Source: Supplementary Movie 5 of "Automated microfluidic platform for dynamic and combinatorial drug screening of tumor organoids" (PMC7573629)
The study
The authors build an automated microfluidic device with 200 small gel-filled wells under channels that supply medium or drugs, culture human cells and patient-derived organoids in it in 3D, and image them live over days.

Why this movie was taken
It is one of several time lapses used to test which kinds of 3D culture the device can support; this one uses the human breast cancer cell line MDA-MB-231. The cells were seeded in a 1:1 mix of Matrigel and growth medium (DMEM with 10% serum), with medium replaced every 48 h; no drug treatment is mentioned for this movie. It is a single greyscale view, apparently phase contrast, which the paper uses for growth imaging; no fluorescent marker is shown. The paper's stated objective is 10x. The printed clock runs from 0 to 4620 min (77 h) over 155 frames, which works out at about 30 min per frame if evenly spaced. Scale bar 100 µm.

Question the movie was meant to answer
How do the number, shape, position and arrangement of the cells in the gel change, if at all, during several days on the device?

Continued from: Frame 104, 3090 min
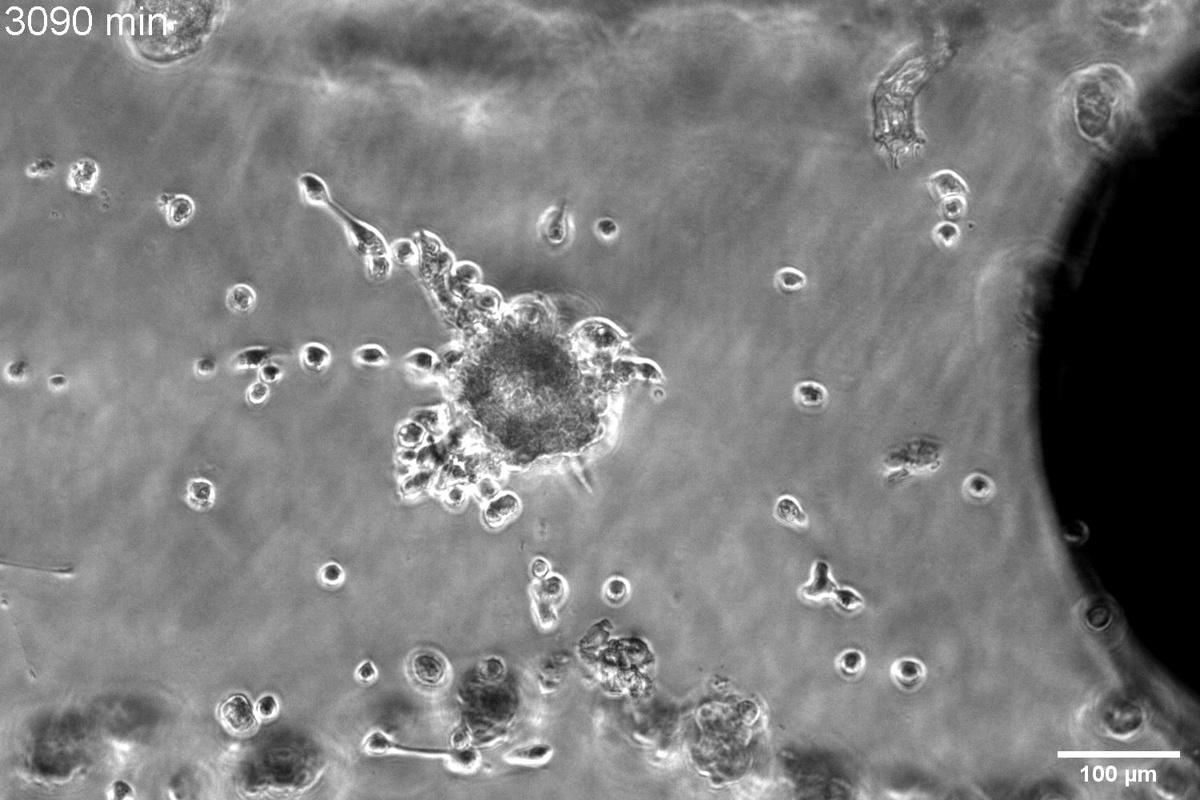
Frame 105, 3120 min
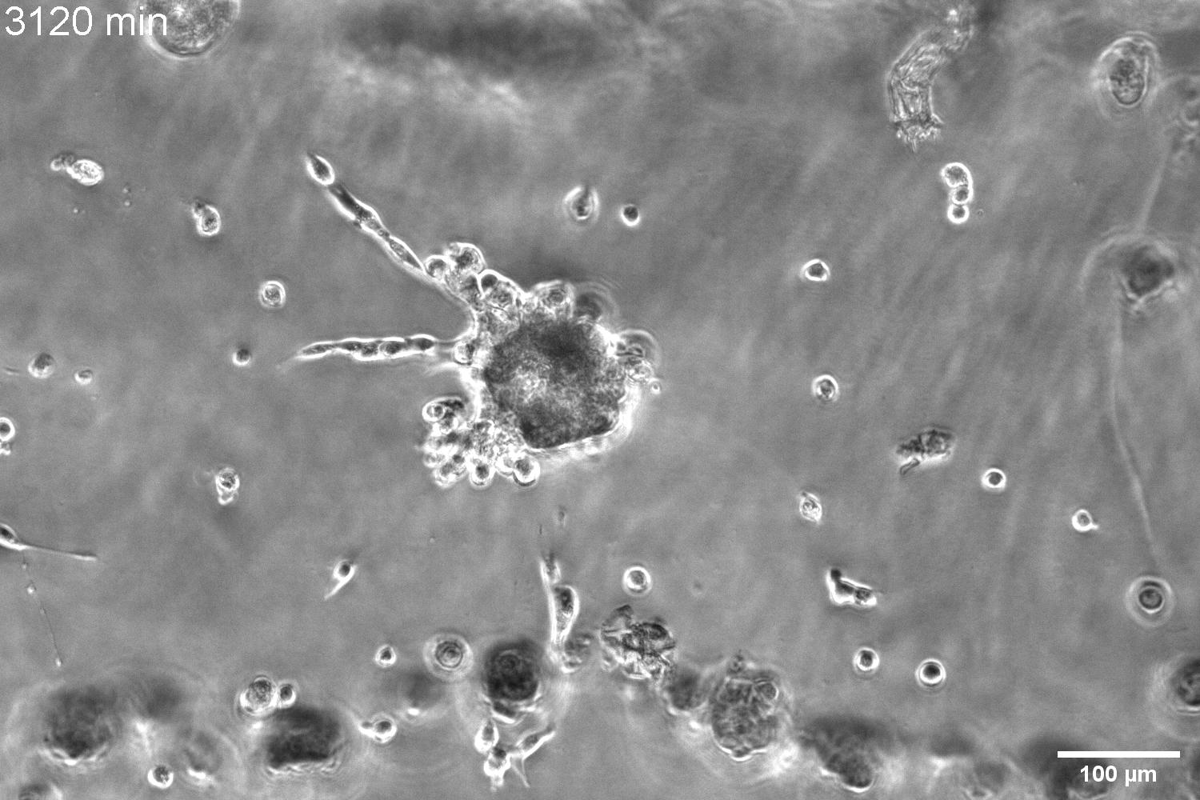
The MDA-MB-231 cells begin to recover within 30 min, so at least those that respread are alive and their rounding was reversible. The row of separate rounded cells left of the aggregate becomes a continuous, tapering train rejoined to the core, and the upper-left cells flatten into a thin chain. Such fast realignment suggests they were still in their old tracks or tethered by fine fibres, so actin protrusion could resume without boring a new path; no matrix is visible to test this. Below the core, the detached rounded group draws out into spindles, and single cells sprout short tails.

Recovery is patchy: the lower-left lobe stays knobbly and the right margin loses protrusions.

The dark body is gone, supporting a bubble that pressed on the gel. Cells move back unevenly, about 20 µm around the core and 40 µm or more near its former lower edge, so the gel's relaxation is only partial. Core size is unchanged.

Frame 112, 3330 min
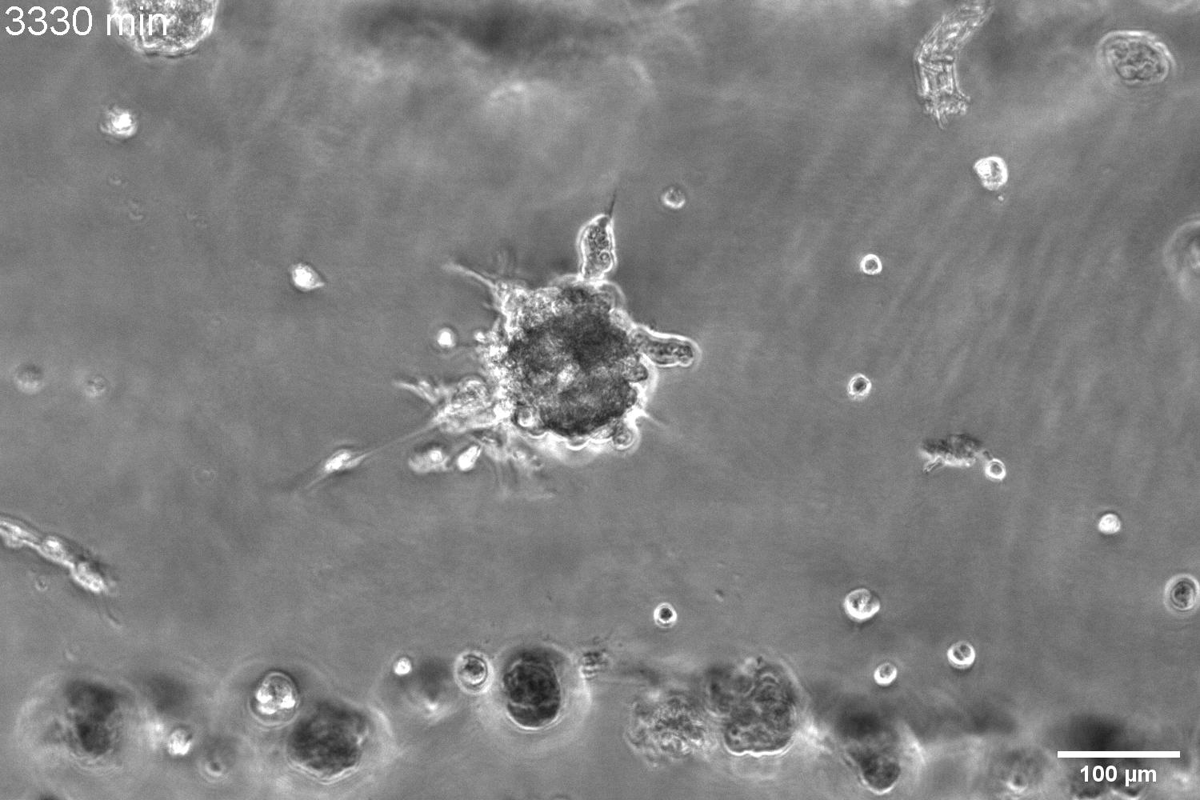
The MDA-MB-231 core now gathers cells more than it sheds them, so the trains re-formed at 3120 min were a brief recovery, not renewed lasting invasion. The left train shortens by 3180 min and the upper-left one by 3240 min; by 3330 min mainly spikes and short protrusions remain, probably because actomyosin contraction drew the cells back in.

Outlying cells also arrive. One cell right of the core elongates at 3150 min, is stretched between a process touching the margin and a trailing fibre at 3180 min, and lies against the margin by 3210 min, leaving a thin line in the gel. That is about 130 µm in 1.5 h, most of it in the last hour, fast for crawling, so tension along the tether or matrix may have helped. Below left, one cell arrives by 3270 to 3300 min, and a second, formerly round, extends a long process coreward by 3330 min. Tension-aligned matrix or a soluble cue could guide them.

Some outward motility continues: stout protrusions grow from the top and right, while the spindles below move away past the band. The core keeps its size, so capture has not visibly enlarged it.

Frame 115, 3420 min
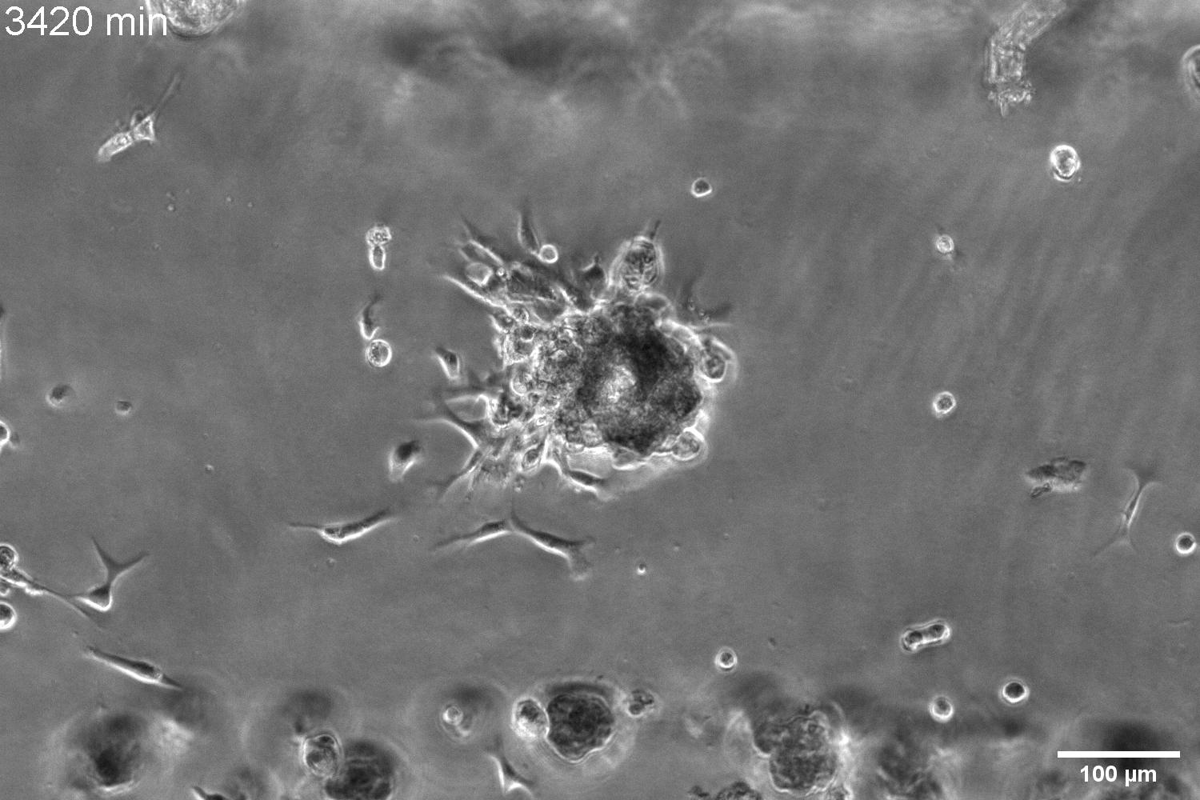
The MDA-MB-231 cells resume invasion as the gel apparently recovers from its earlier squeeze. Between 3360 and 3390 min the field expands: landmarks move right by about 25 µm at far left, 40 to 45 µm at the core and 80 µm at right, and the lower band moves down, reversing the deformation at 3090 min. Cells below left were already extending at 3360 min, but by 3390 min many outlying and border cells are spread. Restored tension and space may aid adhesion and actin protrusion, though fresh medium or warming could also contribute, and refocusing sharpens the contours.

A forked strand below the core separates from it by 3420 min, and the left-edge train resolves into branched and spindle-shaped cells. Invasion therefore returned, so I wrote it off too early at 3330 min.

At the lower right, a rounded body opens into a dumbbell within 30 min. It looks like cytokinesis, but it is probably two existing cells letting go: two joined spindles here at 3060 min became two touching round cells by 3150 min, then contracted into one body about 27 µm wide. Several isolated cells stay round and band clusters mostly stay compact, so the response remains uneven.

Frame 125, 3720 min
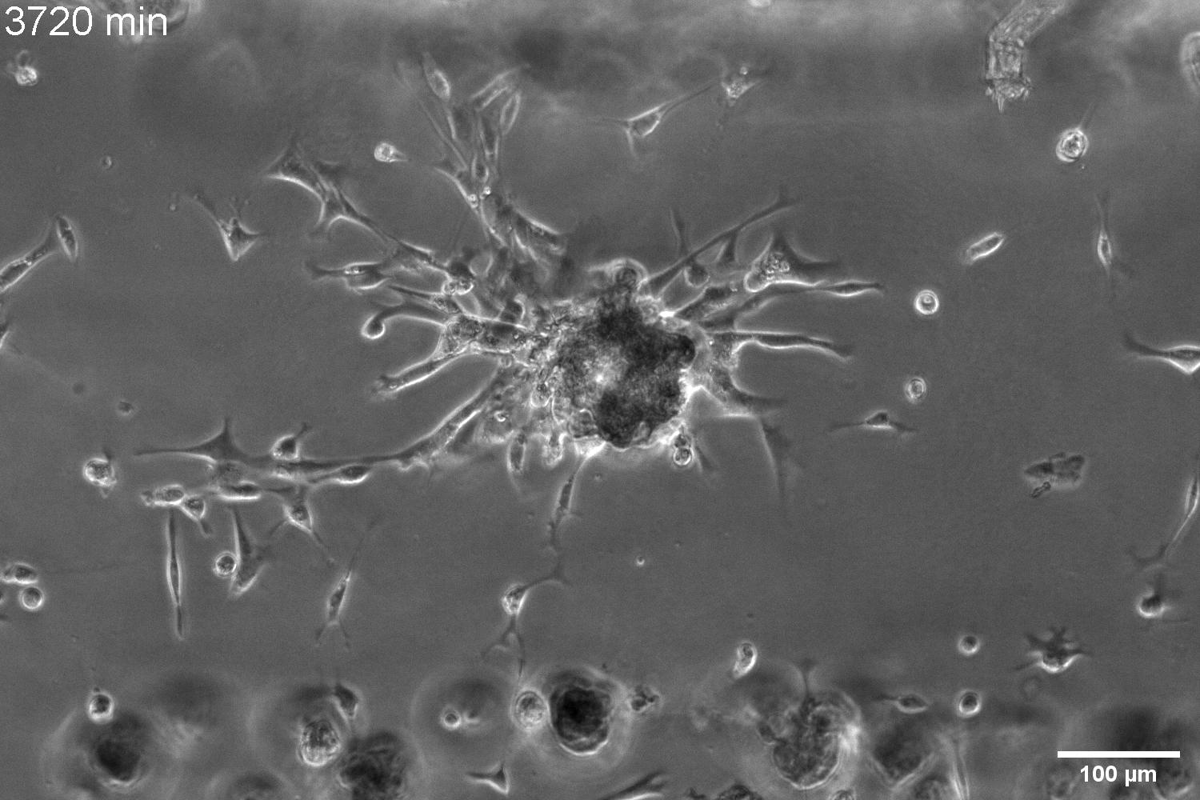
The MDA-MB-231 core now undergoes its broadest invasion so far, confirming the return seen at 3420 min. The left side leads, with elongated cells fanning out by 3480 to 3510 min; the right follows from 3570 min, and by 3720 min strands leave most of the margin. Focus and the debris landmark stay steady, so cells are moving rather than the gel stretching. At the lower left, a train lengthens from 3570 min to roughly 300 µm and sheds separate spindles, as expected if followers use matrix opened or aligned by leaders. Individual arms still turn over: a long, straight process on the left at 3630 to 3660 min is gone by 3720 min.

The core persists but thins: its opaque part loses about a quarter of its area between 3420 and 3720 min and opens around a brighter patch, so export is probably outpacing replacement there. Some band clusters remain compact.

The dumbbell at the lower right resolves into two cells that part by 3540 min; one stays while the other crawls off, a thin thread still joining them across about 170 µm at 3570 min. The two-lobed body at the upper right is a small cluster, two or three round cells since 3090 min, that looks single again by 3720 min; its outline changes, but it does not divide.

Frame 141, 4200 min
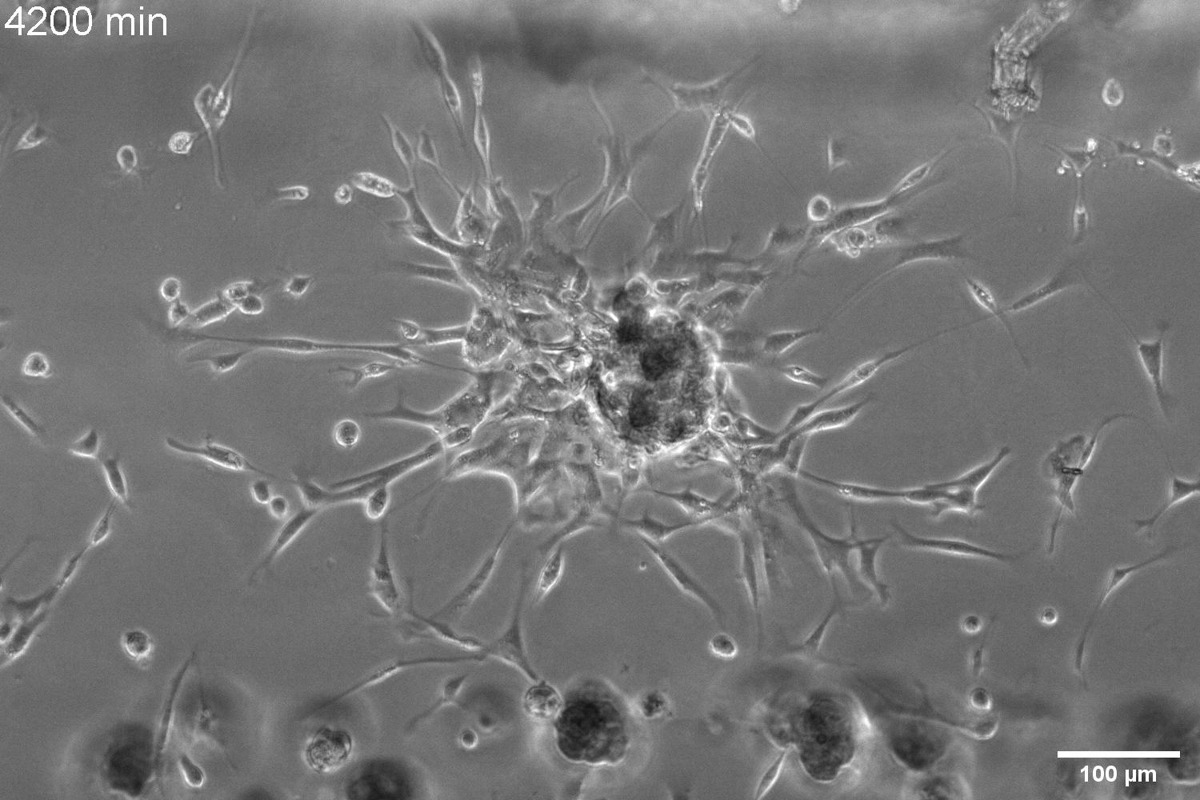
The MDA-MB-231 core becomes the centre of a nearly complete radial outgrowth. Its previously sparse lower side fills last, with elongated cells appearing there by 3960 min and strands reaching toward the band by 4110 to 4200 min. Close to the core, broad, low-contrast cells merge into a fringe, while farther out they separate into spindles and branched chains. Such flat shapes suggest spreading along a surface or gel boundary, with actin protrusion and integrin traction, rather than purely through gel; other MDA-MB-231 spheroids likewise spread broadly where they meet the substrate (PMC13768457). The long lower-left train reshapes, so routes turn over while overall coverage grows.

The dense core's outline is now about a fifth smaller than at 2880 min, a modest loss beside the many cells around it, so division probably adds to export. A round cell at the lower right, single at 4050 to 4080 min, is a figure-of-eight at 4110 min, probably cytokinesis.

The small upper-right cluster breaks up by 3960 min: about ten small bodies surround it, as in apoptosis-like fragmentation of one member, but at least one cell among them survives and elongates by 4110 min. Most band clusters still stay compact.

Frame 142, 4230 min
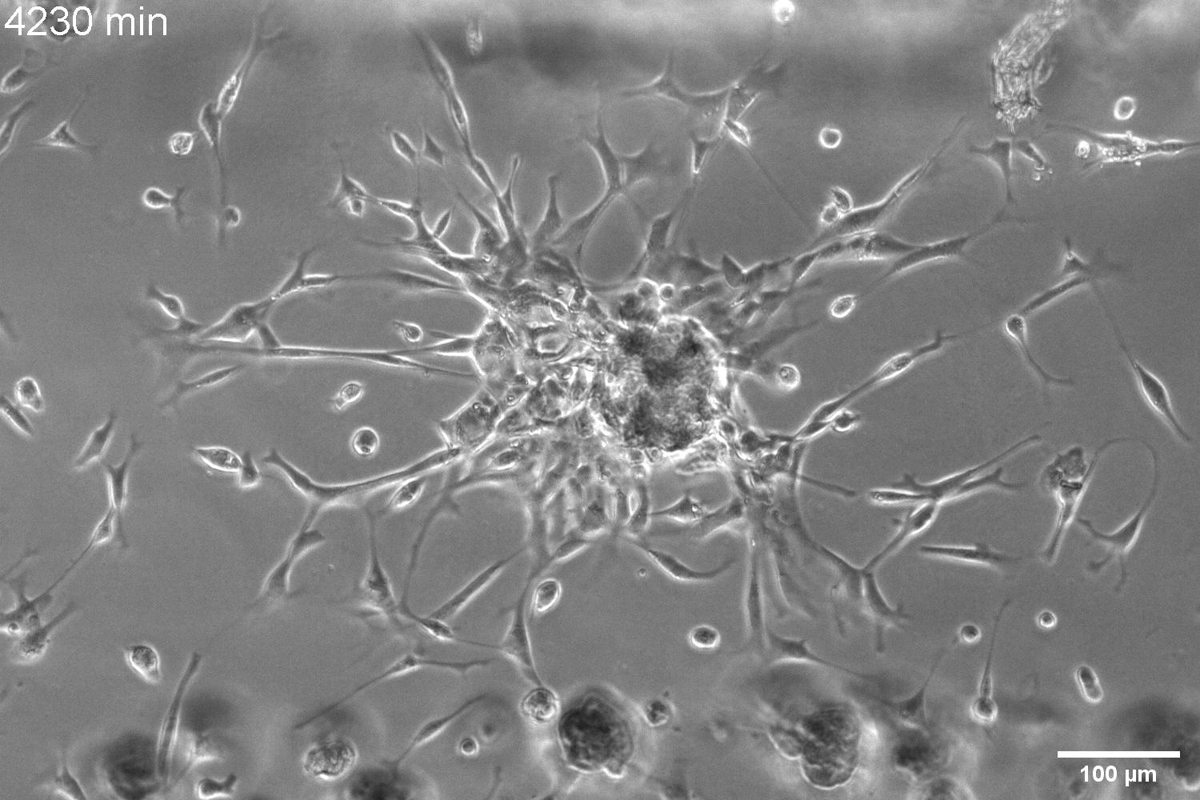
The MDA-MB-231 outgrowth keeps its reach while many of its cells reshape and exchange contacts. Near the core, broad flat cells draw into narrower, sharper strands with open gaps, probably because actomyosin contraction pulls in lamellae, although a small focus change could sharpen them too. At the lower right, a train that joined the core breaks, leaving a short process facing a separate branched group, as expected where cell-cell adhesion is weak.

Rounding and spreading occur side by side. Two cells just right of the core, spindle-shaped at 4200 min, are now rounded; one can be followed by the bright granule it carries. At far left a group of rounded cells gives way to branched cells along the long process. Band clusters and other landmarks hardly move, so this is not another gel squeeze like 3090 min. The overall pattern changes about as much in these 30 min as in neighbouring intervals, so this is the network's ordinary turnover rather than a special event. The rounded cells could be entering mitosis or detaching, and neither shows a clear division.

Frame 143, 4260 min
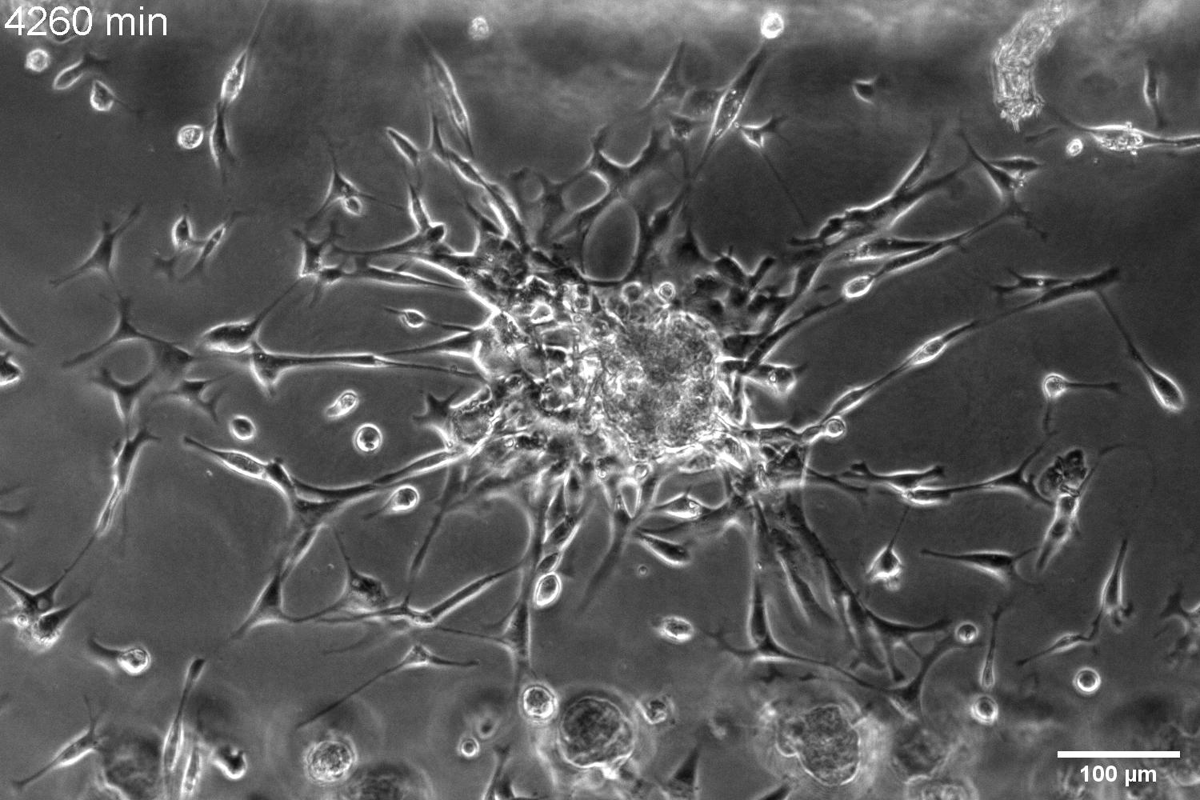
The MDA-MB-231 outgrowth is rewiring its contacts without withdrawing, and some links lost at 4230 min appear to re-form. The lower-right branched group again meets a process from the core, and its strand now extends to the dark, granular body beyond, so the break I described was temporary. Weak adhesion would allow cells to part and then reconnect by actin-driven protrusion, perhaps along an existing matrix track.

The two rounded cells right of the core now differ. The one carrying the bright granule flattens again with short processes against the margin, so it went from spindle to round to spread within an hour without leaving a daughter: temporary detachment, not division. The other is still round, perched where a strand leaves the core, so its fate is open.

At far left the long process shortens, while multipolar cells beyond it form an open, branched network. Band clusters hold position, arguing against another squeeze. The image contrast changes sharply here and exaggerates edges, but the cells along the main right-hand strand can still be matched with those 30 min earlier, so the rewiring is real and ordinary in pace.

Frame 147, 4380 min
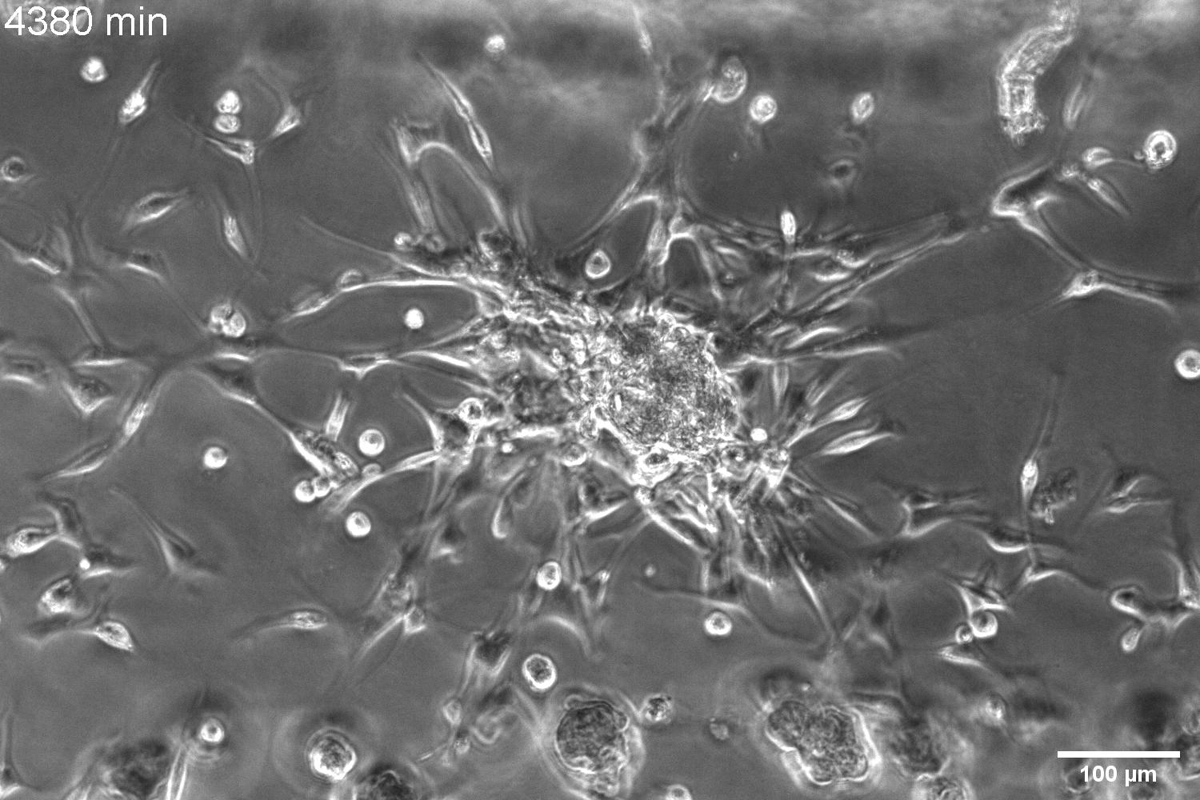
The MDA-MB-231 cells keep exporting along narrow routes, then break contact behind them, so the right side loses connected reach while the core persists. Two spindle-shaped cells to the right of the core advance outward in file along one straight strand from 4260 to 4350 min, the inner one slowing to about 10 µm in the last 30 min. By 4380 min the outer cell sits at the strand's far end, joined to outer branched cells; the inner one is no longer seen and only a faint line remains in the gel. A follower on a matrix track or shared fibre would explain the file, but defocus at 4380 min hides whether the inner cell moved on or drew back. The train toward the granular body similarly thins to a single thread by 4350 min, then parts. Shorter spindles now fan from the core's lower right, so the margin is still supplying cells.

Division is well supported: at the upper left, a spindle at 4320 min gives way to a round cell at 4350 min and two touching round cells at 4380 min, as expected of mitotic rounding then cytokinesis, though a neighbour's arrival cannot be fully excluded. Band clusters stay compact and in place.

